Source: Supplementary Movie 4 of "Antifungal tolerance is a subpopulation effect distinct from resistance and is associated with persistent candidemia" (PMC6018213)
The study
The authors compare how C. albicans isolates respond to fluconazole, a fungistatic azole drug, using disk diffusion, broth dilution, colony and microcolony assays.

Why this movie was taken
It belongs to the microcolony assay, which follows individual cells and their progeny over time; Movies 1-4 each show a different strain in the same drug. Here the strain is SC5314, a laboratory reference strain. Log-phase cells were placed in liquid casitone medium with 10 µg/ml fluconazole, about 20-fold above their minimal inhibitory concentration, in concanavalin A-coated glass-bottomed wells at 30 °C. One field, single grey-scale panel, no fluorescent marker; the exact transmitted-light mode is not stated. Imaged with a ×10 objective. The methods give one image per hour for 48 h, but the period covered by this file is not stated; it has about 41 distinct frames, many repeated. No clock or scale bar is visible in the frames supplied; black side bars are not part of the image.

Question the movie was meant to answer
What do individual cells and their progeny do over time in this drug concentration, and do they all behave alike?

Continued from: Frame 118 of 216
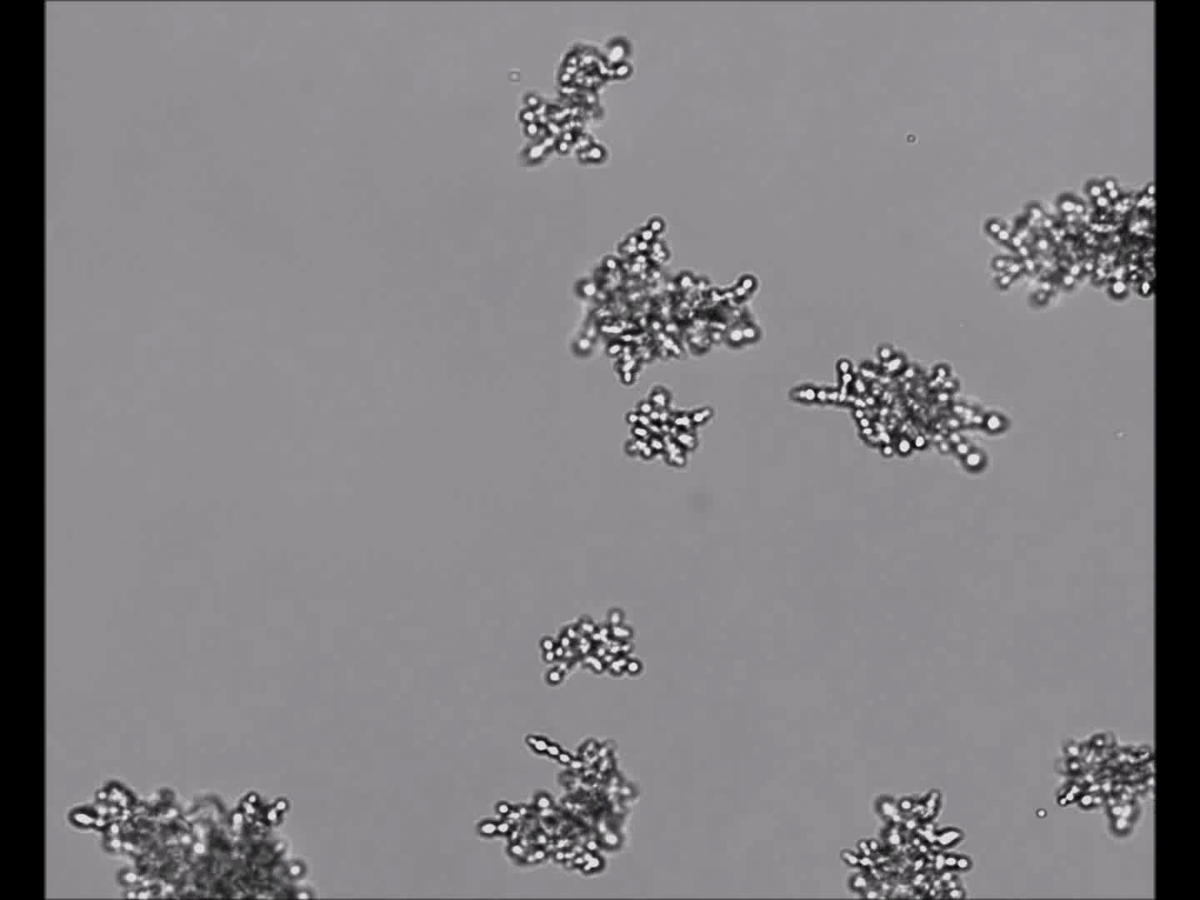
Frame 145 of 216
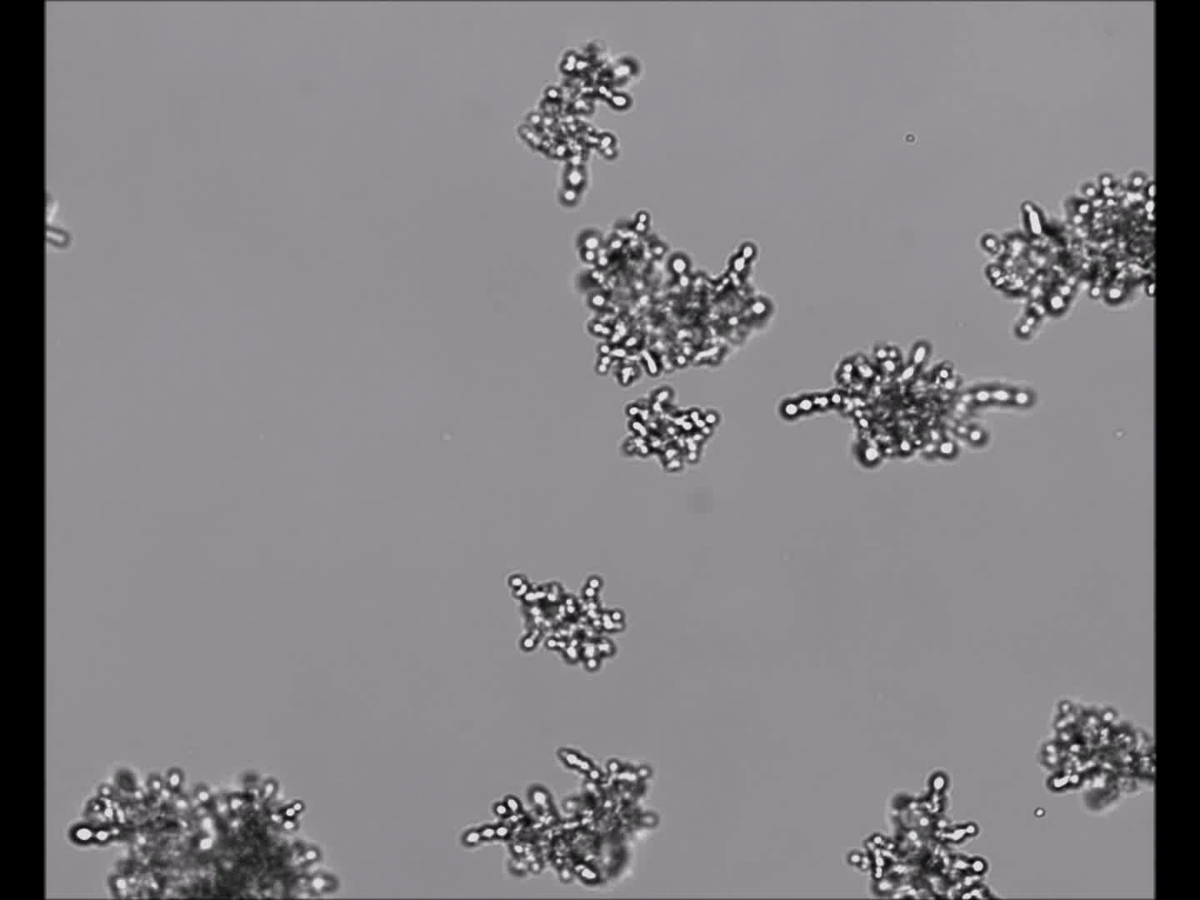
The late starter pulls further ahead: over three imaging intervals it grows about 42%, from about 26 visible cells to roughly 40, while the small cluster grows about 21%, from about 22 to 30. Since the small cluster began well ahead, a long lag did not commit a cell to poor growth in fluconazole. Lineages differ in sustained rate as well as start time, although stacking makes these counts rough.

I leaned too far towards stalled division in the enlarged tips. In the group right of the small cluster, the upper of the two far-side arms that had a big round end is now a longer arm of about three oval cells, so that tip probably budded. On the near side, the thin chain's small terminal bud has swollen into a full-sized round cell, giving a straight chain of four. Two large round cells stand on the same group's lower margin, and the one nearer the small cluster has enlarged. Single rods re-emerge elsewhere, so bud shape remains variable. The late starter's neighbour extends one arm, but the narrow bud on its thin arm does not enlarge, consistent with a local pause or with tilting out of focus.

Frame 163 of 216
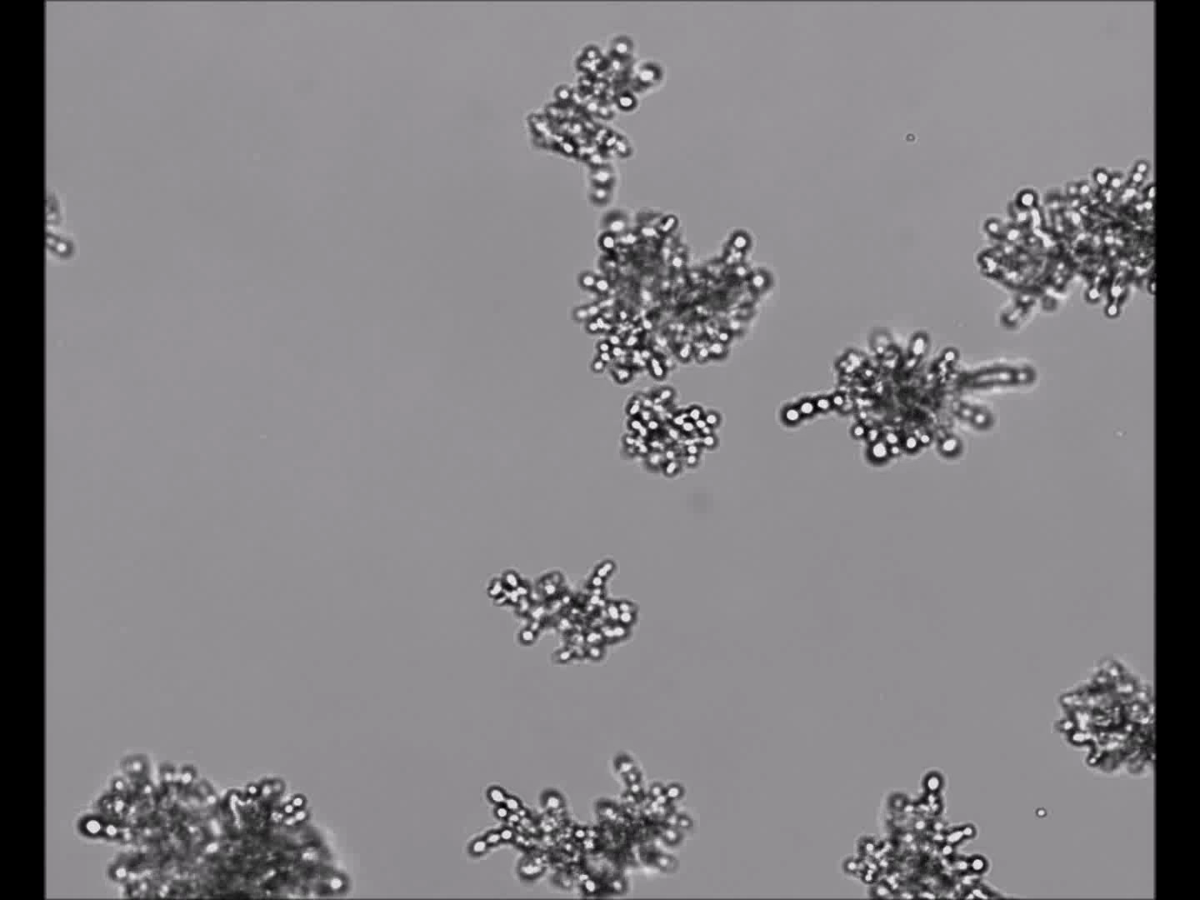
The cells keep dividing in fluconazole without a shared stopping point, and the late starter is still among the more active groups. Over two imaging intervals it grows about a quarter in area: its two upper arms gain a few cells, one ending in a knot of buds and the other a longer chain. The small cluster grows by about a sixth, mostly by filling in. This strengthens the view that lineages differ in sustained rate, although the late starter has also loosened and turned.

Within groups, tips diverge too. The four-cell chain right of the small cluster gains no clear cell, and a large round cell on that group's lower margin enlarges no further and shows no bud. Both may be cycling slowly. In contrast, a rod on the group at the right edge now carries a large round tip cell, so it probably budded. The opposite arm of the four-cell chain's group keeps its length but has probably tilted out of focus, so its blurred cell boundaries say nothing about septation.

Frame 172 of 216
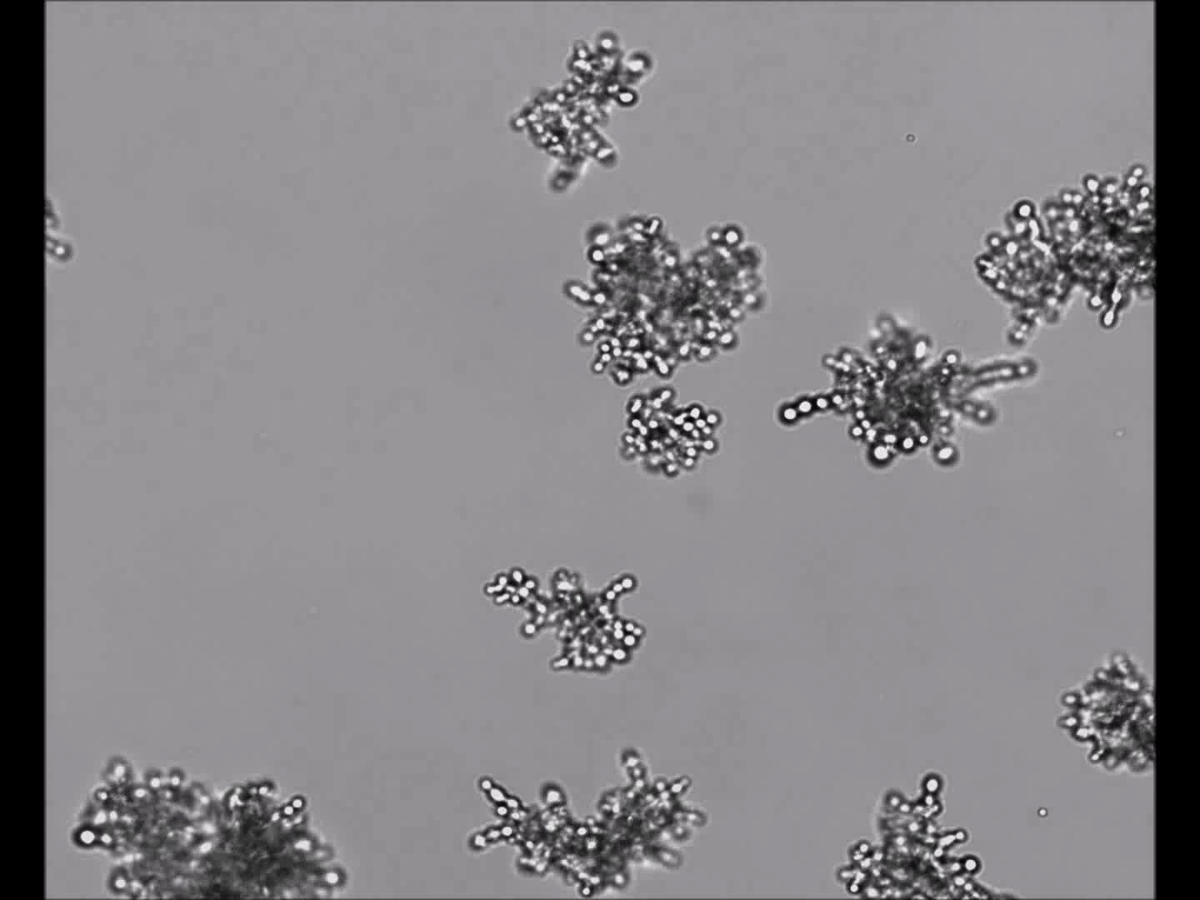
The cells are still budding in fluconazole, but over this single imaging interval growth is patchy and confined to some arms. In the group right of the small cluster, a knot of out-of-focus cells now rises at the upper margin where mainly one blurred cell and a rod stood. That is more than one budding round usually yields in this time, so part of it was probably pushed outward from the pile. The same group's four-cell chain, opposite arm and large round marginal cell do not change, so neighbours sharing the same medium differ, and those tips look increasingly slow or paused.

The small cluster looks nearly the same cell for cell, growing only about 3%. That fits its recent slow pace, but the interval is too short to call arrest. The late starter grows about a tenth, filling in at its lower side with perhaps a few cells, while its upper arm swings outward. The uppermost group pivots again, its tail turning without clearly lengthening.

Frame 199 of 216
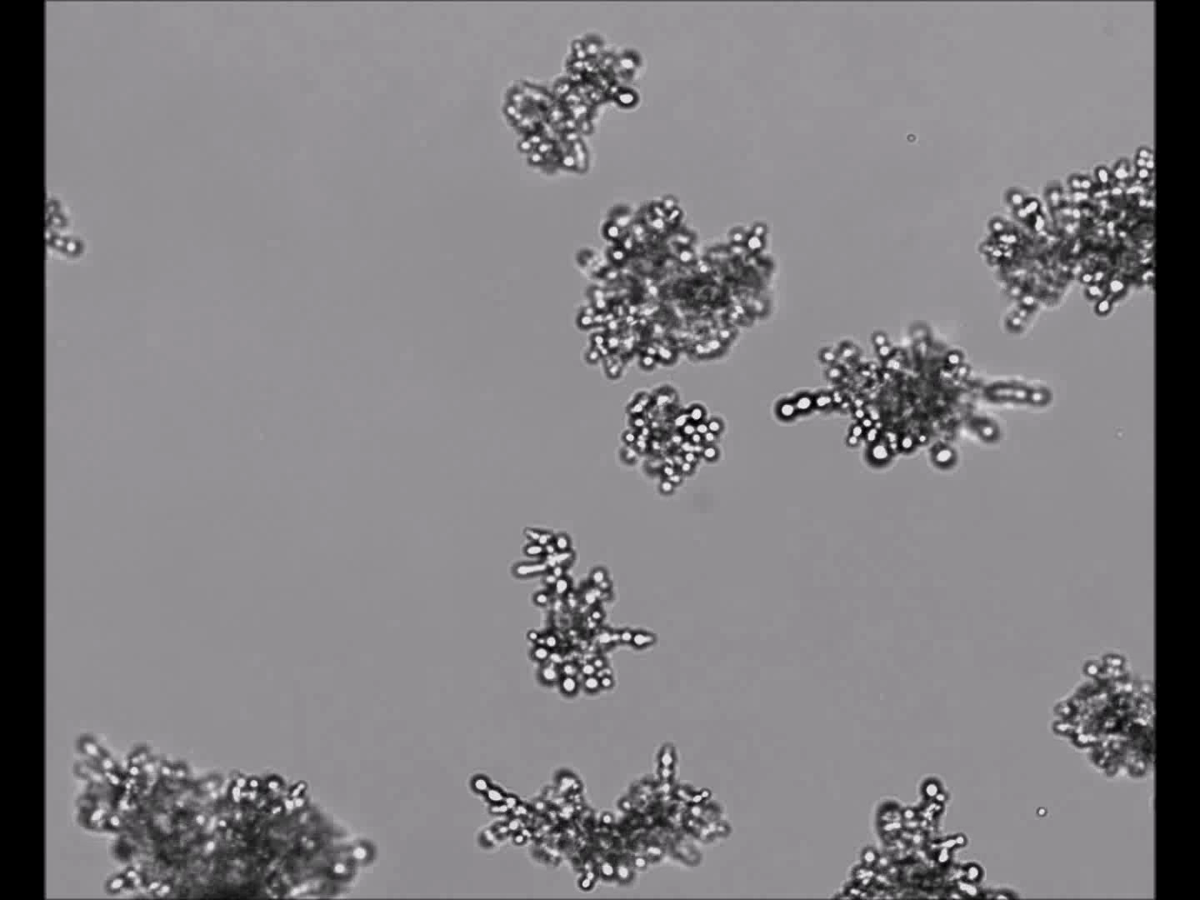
The cells still divide in fluconazole over three more imaging intervals, and the contrast between growing and paused tips sharpens. In the group right of the small cluster, the near-side chain has kept about four cells for eight imaging intervals, although one inner cell now has a side bulge. Two large round cells on the lower margin hold their size, visibly wider than their neighbours, and show no bud on their exposed sides. That is now better evidence for a lasting local pause. Nearby buds share the drug and medium, so the difference probably lies in the cells themselves, such as their sterol supply or cell-cycle state. These images cannot separate slow cycling from arrest or death, or exclude a bud hidden on an inner side.

The small cluster was not arrested: it grows about 16% and adds a short outward projection at its lower margin, perhaps one to three cells. The late starter grows about 22%, gaining several cells, including narrow rods on its upper arm and a pointed side chain, so elongated budding persists or recurs beside rounder growth. It also turns sharply near the end, while the uppermost group's tail folds in, so not every new outline is growth.

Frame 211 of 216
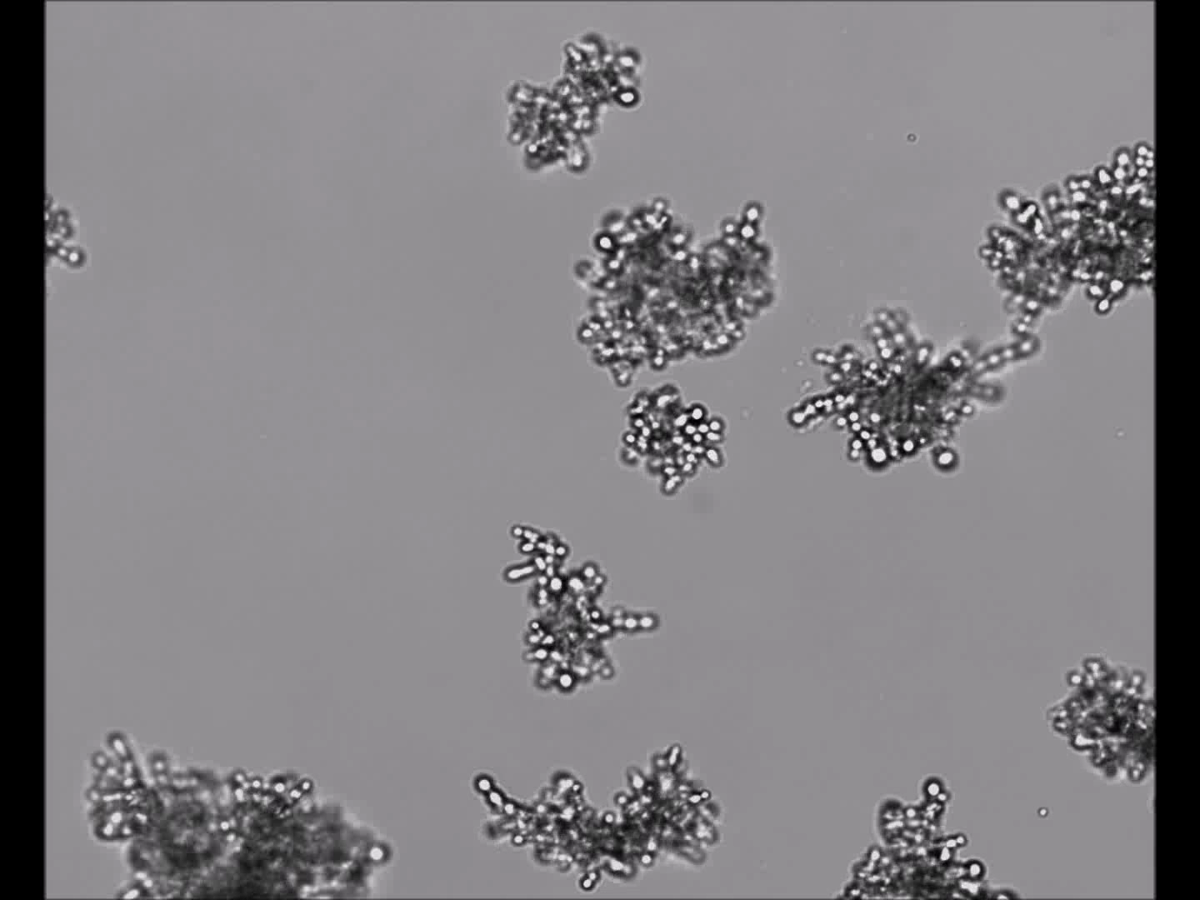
The cells are still budding in the fluconazole in the last image of the movie, but over this single imaging interval new growth is slight, about 4-5% in both the small cluster and the late starter. The late starter's pointed side chain now ends in a distinct round cell, and rods on its upper arm look more beaded. Some elongated buds are therefore probably swelling and septating, as suspected earlier. The group above the small cluster probably gains a cell on its upper right arm.

The largest change is mechanical. The group right of the small cluster tilts: its upper knot fans out, and its opposite arm swings up to meet or overlap a neighbour's chain. Cell boundaries now show in that arm, so its smooth look was probably defocus. The near-side chain looks shorter yet now shows five or six bodies of unequal size, so the tilt has probably exposed side buds or brought neighbouring cells into line with it, and it no longer argues clearly for a pause. The two large round marginal cells still show no bud. They remain the better evidence: response to the drug is uneven within a lineage as well as between lineages.

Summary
*C. albicans* grows by budding, and each bud needs ergosterol for its membranes. Fluconazole blocks Erg11, which makes ergosterol. From other work, cells therefore keep dividing for several hours as their existing sterol is diluted (PMC3958355). The file holds 24 distinct images, so it covers 23 imaging intervals: about 23 h if they are hourly, or up to about two hours each if they span the full 48 h.

Over the first two intervals the attached groups kept budding, many making narrow rods, while one lone cell stayed unbudded (frames 1-19). Three intervals later (frame 46) that cell had become five or six cells, and many groups had returned to rounder budding. The late starter then slowed: its area grew about 3.5-fold, 2.2-fold and 1.7-fold over successive sets of three intervals (frames 19-100). It drew level with the small cluster, founded by a pair, by frame 100 and was ahead by frame 118.

Daughters stayed attached, so groups thickened into piles that pivoted and tilted. Some marginal cells became large and round, and two showed no visible bud late on, yet budding continued elsewhere to the last image (frame 211). Sterol dilution probably contributed to the slowing; crowding and nutrient use may have too.

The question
At about 20 times the inhibitory concentration, every starting unit that could be followed kept producing progeny, but not alike. The lone cell was delayed (frames 1-19), then overtook the small cluster (frames 100-118). Both began at a similar pace once growing, then diverged: from frame 136 to the end the late starter about doubled its area, while the small cluster grew by about half. Within one group, two large round cells stayed unbudded while other tips budded (frames 163-211). In the companion movie of strain P87, which grows poorly above its inhibitory concentration, an isolated group grew only about 7% over that same period, so continued growth is not shared by all strains.

The movie answers partly. Continued growth and heterogeneity are clear. Exact rates are not, because the imaging interval is unstated, cells stack and groups move, and only two units start small enough to count. Without a drug-free control, it cannot show how much of the slowing or variation fluconazole causes.

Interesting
First, buds elongated early (frames 10-19), then many rounded by frame 46, with rods recurring later. This may be a temporary delay in switching from tip to all-round growth, or a medium effect. I am confident of the shapes, not the cause. A drug-free control with septin and actin reporters would test it.

Second, large round cells persist at group margins (frames 145-211). Growth may have outrun division, perhaps with raised ploidy, as in other work where larger fluconazole-treated cells held more DNA (PMC3958355), or the cells may be dying and swollen. I am moderately sure they are enlarged, since focus contributes. Nuclear and viability dyes, higher magnification and DNA measurement of recovered cells would distinguish these.

Third, daughters rarely if ever separate, even when round. Septum digestion may be impaired, for instance through low Ace2-dependent chitinase and glucanase activity; cytokinesis itself may fail, which other work proposes for chains of fluconazole-treated cells (PMC3958355); or attachment may be normal here, since groups were already attached in frame 1. I am sure of the attachment, unsure of the cause. Calcofluor staining, a cytoplasmic marker to test for open bud necks, *CHT3* reporters and untreated controls would test it.

